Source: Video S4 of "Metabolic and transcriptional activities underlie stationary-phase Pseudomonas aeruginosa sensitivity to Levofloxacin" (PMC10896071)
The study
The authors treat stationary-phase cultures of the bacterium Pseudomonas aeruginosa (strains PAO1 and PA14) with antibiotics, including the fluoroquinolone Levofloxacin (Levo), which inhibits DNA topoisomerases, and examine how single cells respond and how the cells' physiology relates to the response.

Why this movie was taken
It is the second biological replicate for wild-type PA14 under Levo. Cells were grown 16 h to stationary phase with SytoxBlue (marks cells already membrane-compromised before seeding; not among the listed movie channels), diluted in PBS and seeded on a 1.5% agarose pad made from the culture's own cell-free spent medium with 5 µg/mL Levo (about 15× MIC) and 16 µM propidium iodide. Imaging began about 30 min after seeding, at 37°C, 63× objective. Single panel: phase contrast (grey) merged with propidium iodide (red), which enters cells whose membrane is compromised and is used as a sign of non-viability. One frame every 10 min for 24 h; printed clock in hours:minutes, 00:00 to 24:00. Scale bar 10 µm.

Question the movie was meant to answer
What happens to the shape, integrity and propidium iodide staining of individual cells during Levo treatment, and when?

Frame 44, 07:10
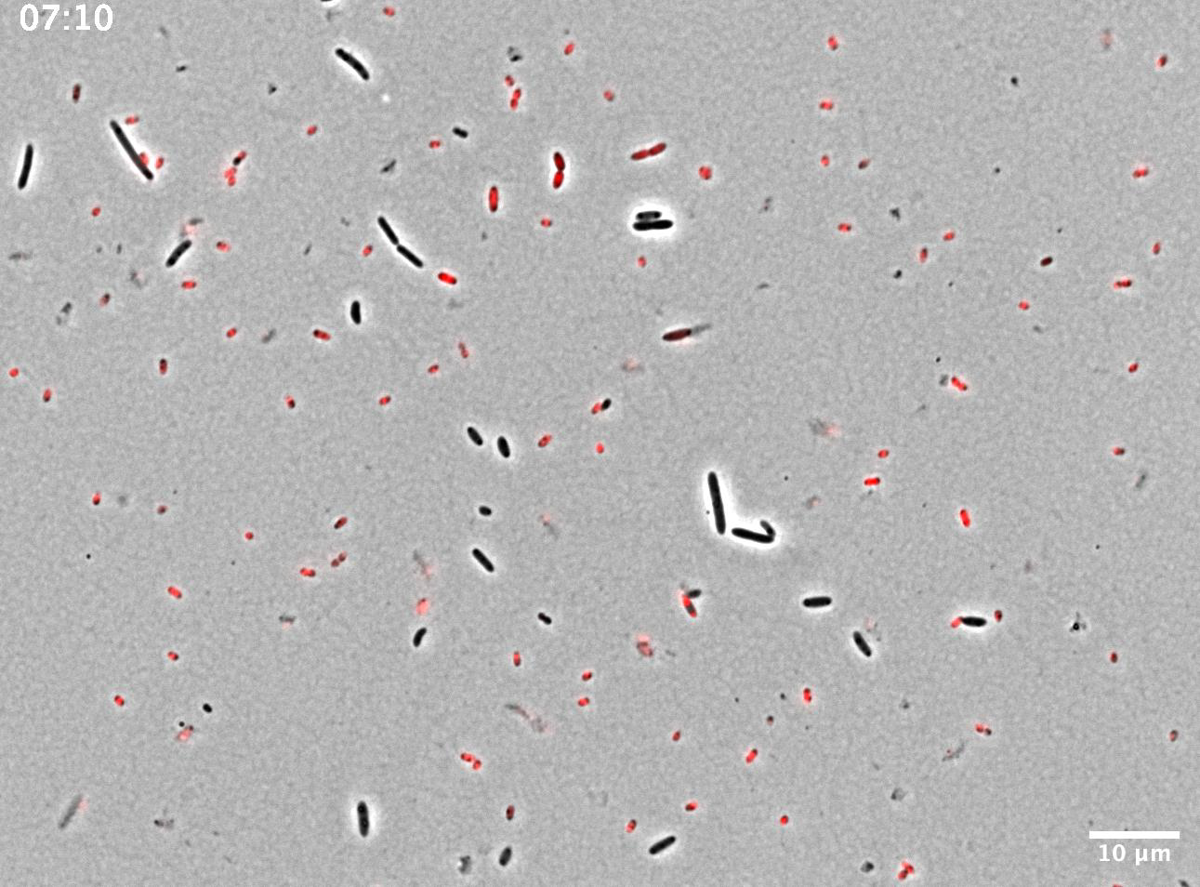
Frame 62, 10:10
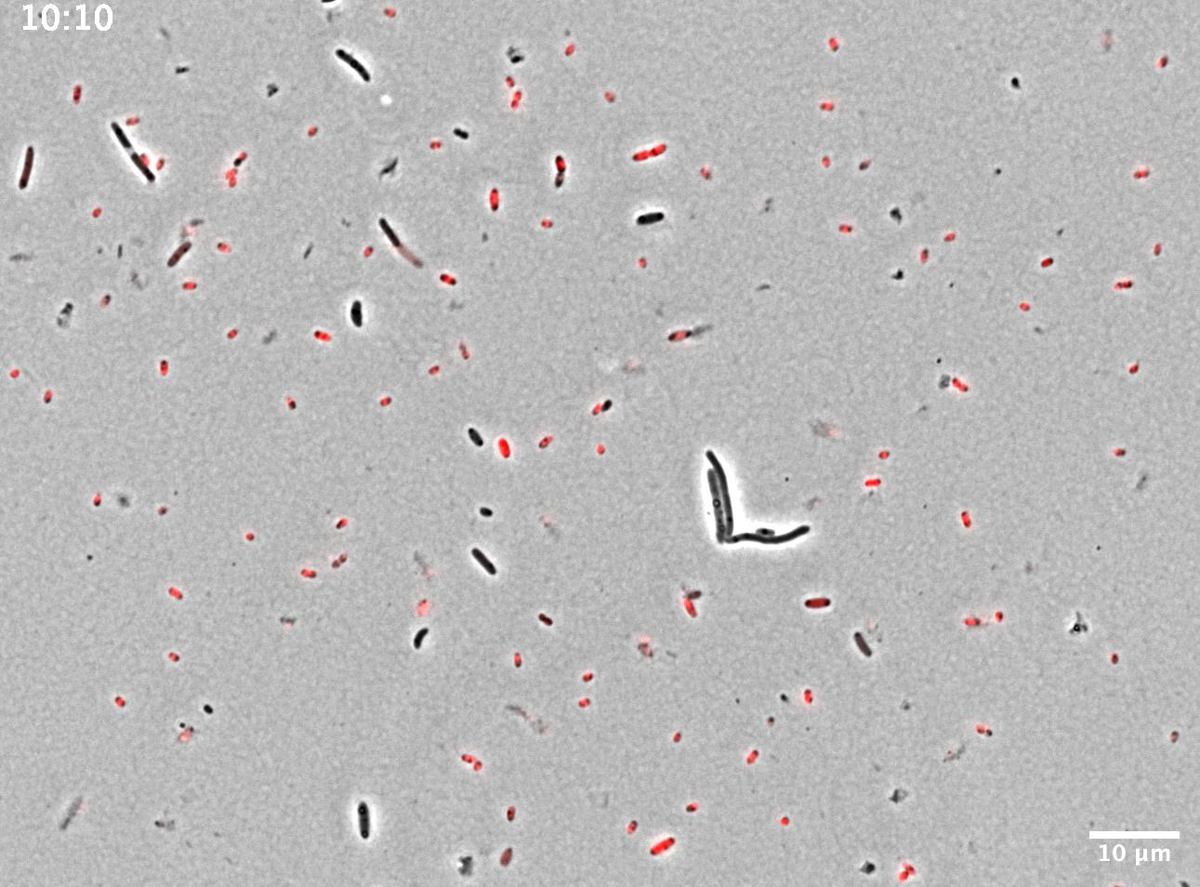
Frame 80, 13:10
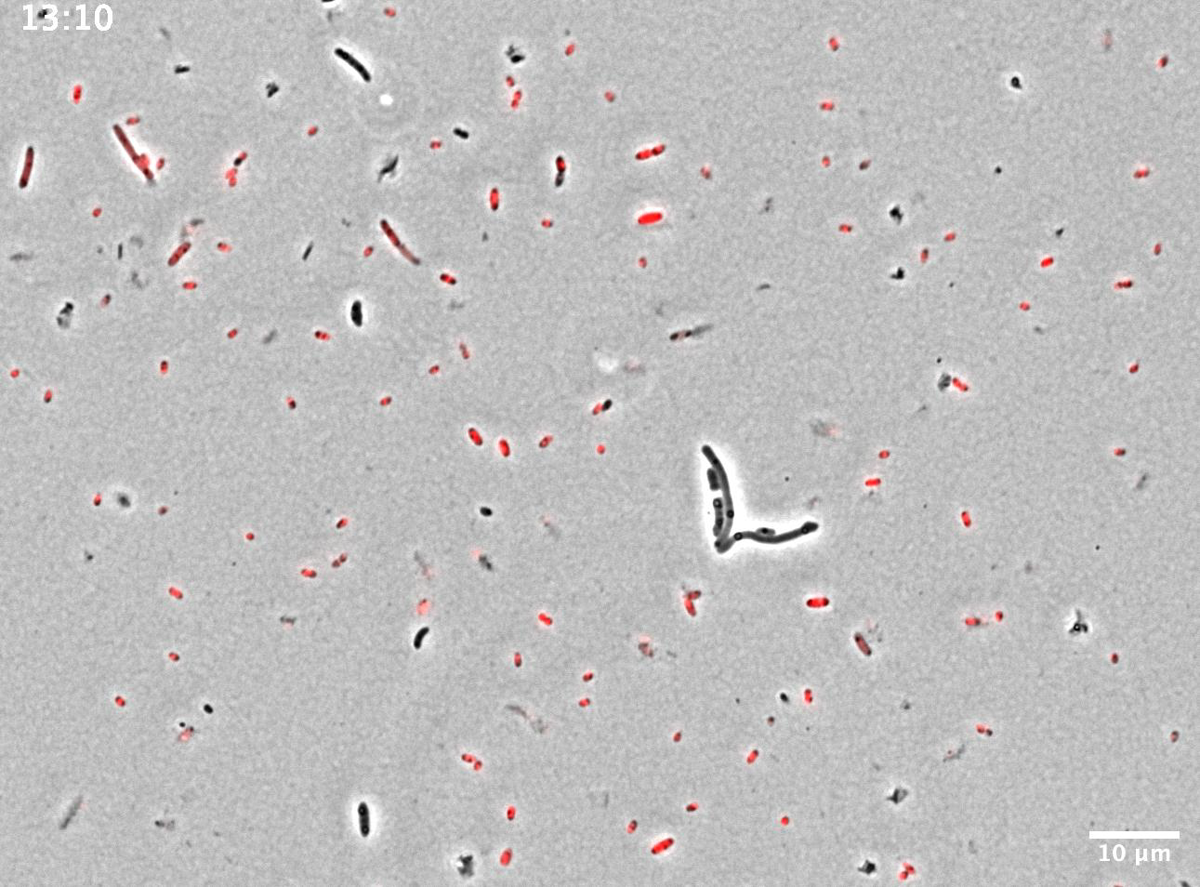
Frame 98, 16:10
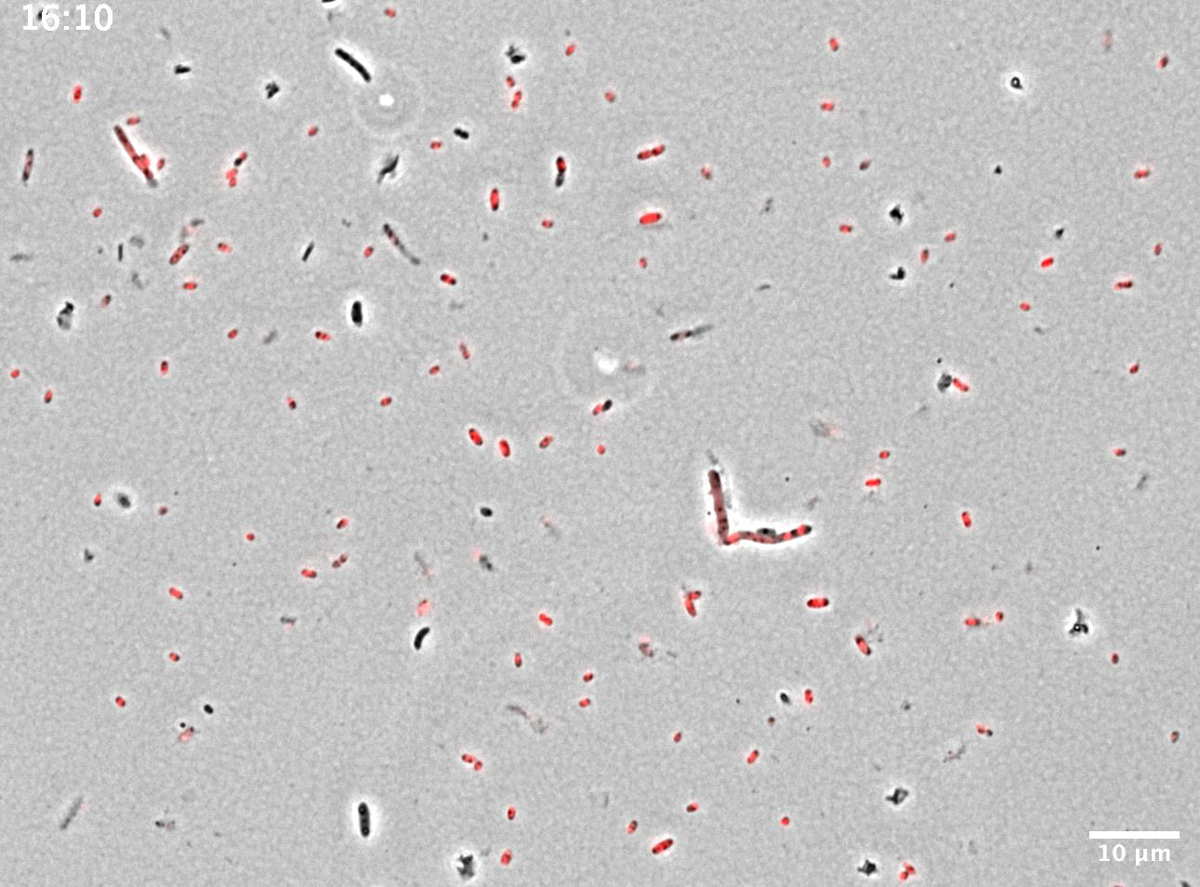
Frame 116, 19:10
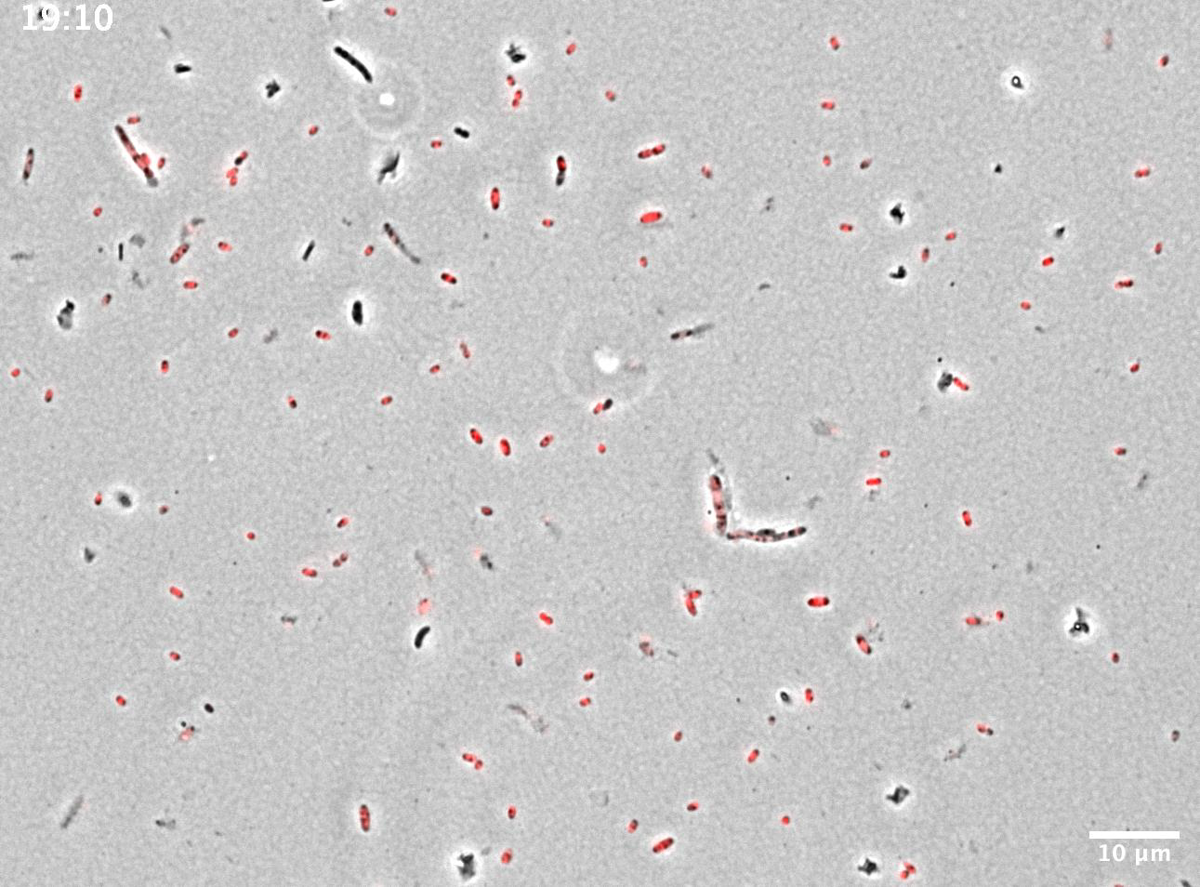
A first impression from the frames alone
Cytoplasm withdraws reversibly inside a standing wall, and the gap refills when dye enters. Seen: a pale gap opens and closes within 10 min at 08:00, hours before any staining. Later gaps last for hours in unstained cells, then fill as propidium iodide enters (11:40 and 14:10). Established: fluoroquinolone-treated E. coli show comparable cytoplasmic condensation attributed to small membrane leaks (PMC8055701). What stands out is the order: condensation first, re-expansion at loss of the barrier, and one complete reversal. Inference: an ion and water leak shrinks the cytoplasm before large dyes can pass, so these cells are already failing, or recovering, while scored intact.

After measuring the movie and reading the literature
Pale gaps inside dying bacteria refill near staining
In seven long antibiotic-treated Pseudomonas cells a pale gap opened inside the rod; of eight gap episodes, six closed within 30 minutes before the death dye appeared or in the same frame, and two closed with no dye entering.

Untested first: these movies have no membrane, periplasm or wall marker and one frame per 10 min, so the mechanism cannot be settled. What is seen is that in long levofloxacin-treated P. aeruginosa cells the dark cytoplasm can part inside a rod whose outline persists, leaving a pale gap up to about 1 um long.

The first reader's two cells are real. The straight rod has a gap in one frame, 08:00, closes, and lengthens from 7.4 to 7.9 um over the next hour. A second gap lasts from 10:30 to 14:00 and is gone at 14:10, when dye appears in it; the upper half stains about 40 min later, so a partition was probably present. The 8 um rod is gapped from about 09:30 to 11:20 and filled at 11:30, with dye in its clean half at 11:50. Stage and focus were stable.

A detector that finds both known gaps was run on five other movies. Four further cells appeared in wild-type PAO1 and one in the other wild-type PA14 replicate; none was recognised in PA14 recA or E. coli, both weak tests. Of eight gap episodes in seven cells, six refilled within zero to three frames of dye: three before it, three in the same frame. Two of eight refilled with no dye: the 08:00 event, and a PA14 cell that filled at about 21:40-22:20 and was unstained at 24:00. Other readings go against a strict order: faint red preceded the straight rod's refill, one PAO1 cell only partly refilled before collapsing, and many cells stain without any visible gap.

The best reading is plasmolysis. It is shown with markers in fluoroquinolone-treated E. coli (PMC8055701), where it is described as irreversible except briefly after osmotic shock. What is left as new is spontaneous refilling in P. aeruginosa, usually close to dye entry. That refilling marks loss of membrane selectivity, through swelling of trapped macromolecules, is inference and the two unstained refills limit it. 'Reversible' holds as a description for two of eight episodes; recovery of those cells is not shown, and the straight rod later died.

The paper's text, Figs 2 and 3, supplementary text and reviewer file, searched by keyword, do not mention it; figures inside the docx could not be opened. Cells were scored at 0, 1, 3, 5, 7 and 24 h, outside every gap episode, so such cells would count as intact. With seven cells and a limited literature search, this is a repeatable new case of a known kind, for long wild-type cells only.

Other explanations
1) Separation of two daughters, about 12%: for, rod A's halves stain about 40 min apart, so a septum probably borders its gap; against, rod B's length changed <=0.2 um while the gap opened and closed, and gaps fill in about one frame. Septum plus retraction of one daughter is compatible with the main reading. 
2) Envelope bulge or bleb, about 8%: blebs lie beside the S1 (525,341) gap; rod B has a growing polar bleb. 
3) Optical, focus or halo artefact, about 3%: focus and drift stable; isolated cells show it. 
4) Dye binding causes the filling, about 2%: 3 of 6 fill before visible red and 2 of 8 without it. 
5) Pad drying: gaps are asynchronous; a slow contribution is not excluded.

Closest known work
PMC8055701 (opened by keyword): ciprofloxacin- or kanamycin-treated log-phase E. coli form phase-light regions, shown by compartment markers to be plasmolysis; about 90% of ciprofloxacin cells condense and most later lyse by turning fully phase-light. Same: drug class and appearance. Different: condensation there is called irreversible and ends filamentation; reversal was brief, in about 10% of cells, after hypo-osmotic shock. Left as new here: spontaneous refilling (8 of 8 episodes at least in part), two without dye, six within 30 min of PI, in P. aeruginosa, 7 cells. 
PMC10896071 (source, opened by keyword): not mentioned where searched. 
PMC13628624 (abstract opening only): single-cell permeabilisation kinetics in E. coli and S. aureus under photodynamic treatment. 
From memory, unchecked: antimicrobial-peptide shrinkage work, colloid-osmotic lysis.

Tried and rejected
Drift, focus (none). Collinear-gap detector found both known gaps in the main movie, then ran on five movies; most hits are divisions, neighbours or stained ghosts, rejected by eye. Only the top 8 tracks of 79 (S1) and 32 (S2) were viewed, so no frequency is estimated and gap-free or unfilled cases may be missed. Phase-bright round inclusions (S3 152,204; rings in rod A; S2 236,1108 about f92-104) are not counted. Early positions for rod B (rod B kymograph) were wrong and unused. My first report said rod A's upper half stayed dark over an hour; the on-axis reading in a check shortens this to about 40 min. A PI-onset comparison with matched gap-free cells was not done. Red is display-scaled 8-bit.

